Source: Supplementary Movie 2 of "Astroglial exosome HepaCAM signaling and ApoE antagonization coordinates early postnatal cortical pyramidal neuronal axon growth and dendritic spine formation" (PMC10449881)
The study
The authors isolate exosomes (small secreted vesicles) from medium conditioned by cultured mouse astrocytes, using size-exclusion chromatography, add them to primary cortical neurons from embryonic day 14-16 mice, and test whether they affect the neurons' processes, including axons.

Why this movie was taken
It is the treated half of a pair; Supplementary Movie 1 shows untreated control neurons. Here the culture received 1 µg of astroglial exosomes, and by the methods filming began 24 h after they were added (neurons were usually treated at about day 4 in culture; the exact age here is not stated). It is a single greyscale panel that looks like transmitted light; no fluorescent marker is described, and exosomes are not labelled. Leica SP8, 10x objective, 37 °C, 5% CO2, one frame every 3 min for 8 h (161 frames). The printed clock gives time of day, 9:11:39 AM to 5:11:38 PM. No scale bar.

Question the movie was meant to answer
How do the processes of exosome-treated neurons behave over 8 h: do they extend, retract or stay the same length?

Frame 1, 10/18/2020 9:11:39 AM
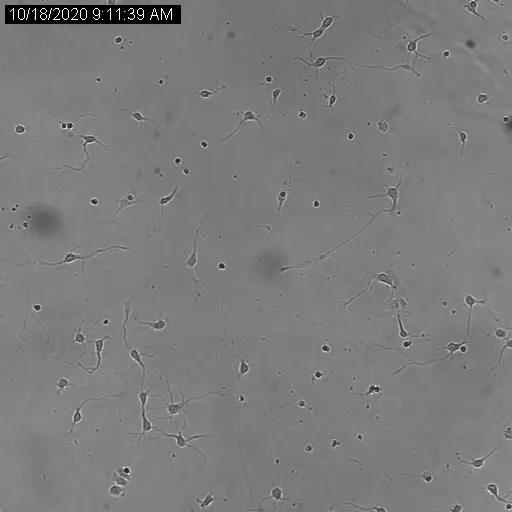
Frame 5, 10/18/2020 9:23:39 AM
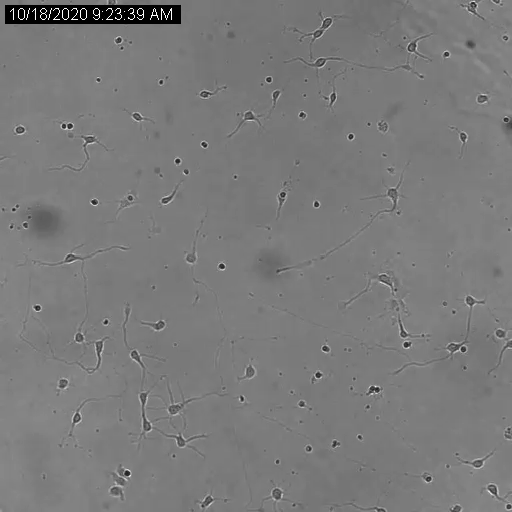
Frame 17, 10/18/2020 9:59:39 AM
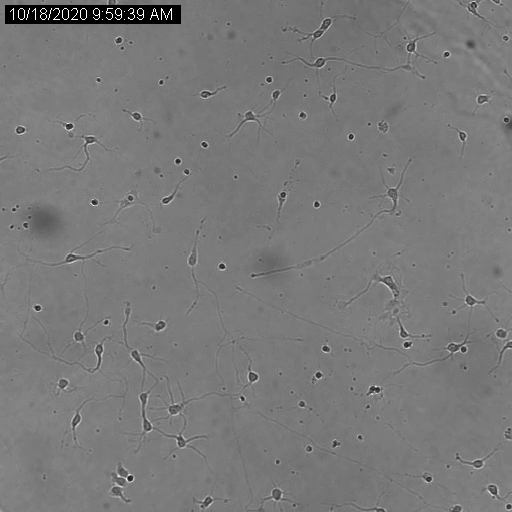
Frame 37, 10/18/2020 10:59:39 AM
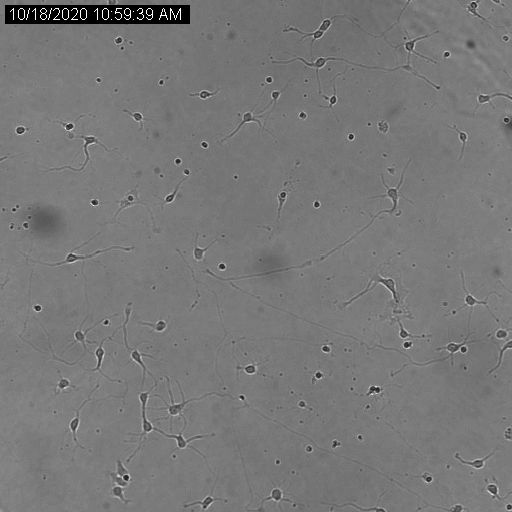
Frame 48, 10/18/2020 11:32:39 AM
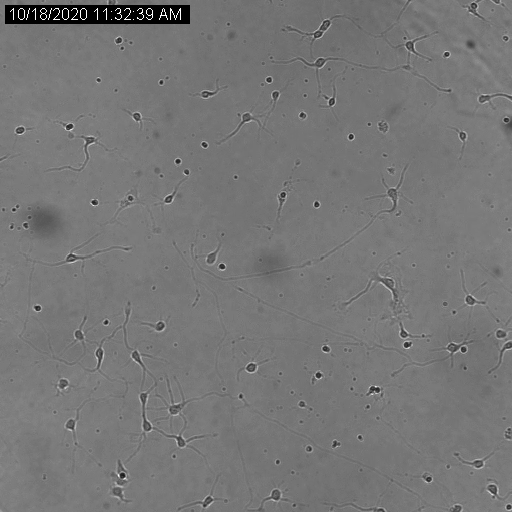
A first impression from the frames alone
Linked neurons seem to switch between a thick link with few side neurites and a thin link with many. Seen in the sampled frames: the link is thick at about 9:11-9:38, thin or faint from about 9:50 to 12:32, thick again at about 1:02-3:05, thin at about 3:20-4:29, and thick at 4:41-5:11. The upper neurites of the multipolar neuron, and partly the spikes of its partner, look opposite: conspicuous at 9:59-11:41 and again at 3:20-4:29, reduced around 1:17-1:44. Each state lasts for one to several hours, longer than the travelling thick segments in the notes, so those waves alone do not explain it. Known: neurites of one neuron compete for shared material. Inference: the link and side neurites may draw on one limited pool, and the partner's similar timing raises mechanical or contact-dependent coupling between the two cells. The first cycle is weakened because opening frames hide faint neurites; the second is not affected by that.

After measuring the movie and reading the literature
One neuron's link and side-branches vary oppositely
In one treated neuron, the process joining it to a neighbour darkened when its other processes were faint and faded when they were prominent, while its cell body shifted about a pixel toward the neighbour; the neighbour's own processes showed no matching rhythm.

What the claim lacks comes first. Nothing is labelled and the link was not cut, so cause and mechanism are untested. Repeats are poor: 0 of 3 linked pairs in the control movie showed the pattern, and of 5 other linked cells in the treated movie one showed it on both its links, one on one of two, three not. Pairs were hand-picked, because an automatic finder missed the target.

What is seen concerns one neuron at the right of the field, joined by a vertical process to a cell below. The link is dark in frames 1-8, faint at about 15-70, dark at about 78-118, faint at about 127-148 and partly recovered at the end. The upper cell's side neurites run the other way: r=-0.79 after frame 25, when compression has settled, and -0.86 after frame 41; by visible length, -0.69. A generic ring measure is weaker, -0.66 with p=0.053. Only about six samples are independent.

The first reading is wrong or too strong on three points. The partner does not follow: r=-0.29 by hand, 0.02 by the generic measure. There is no clean switch; the second dark phase fades gradually. Travelling bulges cannot be set aside, since dark bulges pass the link at frames 77-83 as it darkens. Width is at the pixel limit, so 'thick' means contrast.

The upper soma also shifts about one pixel toward the partner when the link is dark, r=0.84, while debris stays still. Its parts agree and a pixel-swap test shows no bias, but its right-hand process does not move with it. In another cell the soma shifts with a link without any trade-off, so the two need not be one mechanism.

I favour ordinary coordination between neurites of one cell, at about 55%. The nearest paper, PMC13538037, reports one neurite extending while others retract, and PMC4805541 reports shafts widened in and behind actin waves. Against it, the phases last about two hours, not 25 minutes, and the bulge seems to head toward the upper soma. Two overlapping neurites, or tension, remain open.

Within-cell neurites trade off weakly in both movies (13 treated, 19 control cells), so exosomes are not implicated. The source paper's text, Figures 1, 2, 3, 5, 6 and Supplementary Figure 2 do not report it. A volume dye with actin label, then cutting the link, would decide.

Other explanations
(1) Mechanical: soma shift and link tension change how processes lie and look; about 20%. For: soma r=0.84, same time or 0-12 min ahead; soma shift toward the link also in the one other clearly negative cell (0.87). Against: link/side-neurite partial correlation given soma position is still -0.56; soma shift also occurs without the trade-off (x176,y407: 0.87 with r 0.04); neurites have moving tips. (2) Two overlapping neurites, one from each cell, in the link; about 14%. For: forked stem and bulges apparently in both directions (by eye). Against: no second strand resolved. (3) Chance from slow drifts; about 10%: about 6 independent samples, non-repeating controls. (4) Focus or compression; about 1% after f25: nearby object contrast correlates only -0.22 to -0.39. (5) Both cells coupled: not supported.

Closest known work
Nearest: PMC13538037 (opened, passages): unpolarized cortical and hippocampal neurons extend one neurite at a time while others retract, driven by somatic actin waves at 2.6 per hour. Same: trade-off within one cell. Different: length on a 25 min scale, no linked neighbour, no hours-long shaft contrast state. PMC4805541 (opened, passages): actin waves widen the shaft and raise volume in and behind the wave. PMC3911915 (opened, passages): tubulin competition model. PMC6168249 (opened, passages): bidirectional actin blobs in fly dendrites. PMC5741660, PMC5372798 (abstracts) and PMC5478281 (abstract, a check, axon zippering). Left as new: only that the competing process is a contact link, on a slower clock, with soma shift, in one cell.

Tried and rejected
Partner coupling. Focus/compression after f25. Field drift. Template artefact for soma shift (pixel-swap test). True width change. Clean two-state switch. Exosome-specific effect: not testable; weak neurite trade-off in cells of both movies, -0.16 in 13 treated (null 0.02+-0.09), -0.11 in 19 control (null 0.05+-0.07), and no blind sampling of pairs. Automatic pair finder discarded: it missed the target pair and took single neurites for links. A first ring script printed nothing and was rewritten. Cell pair at x385-403 was the wrong object.

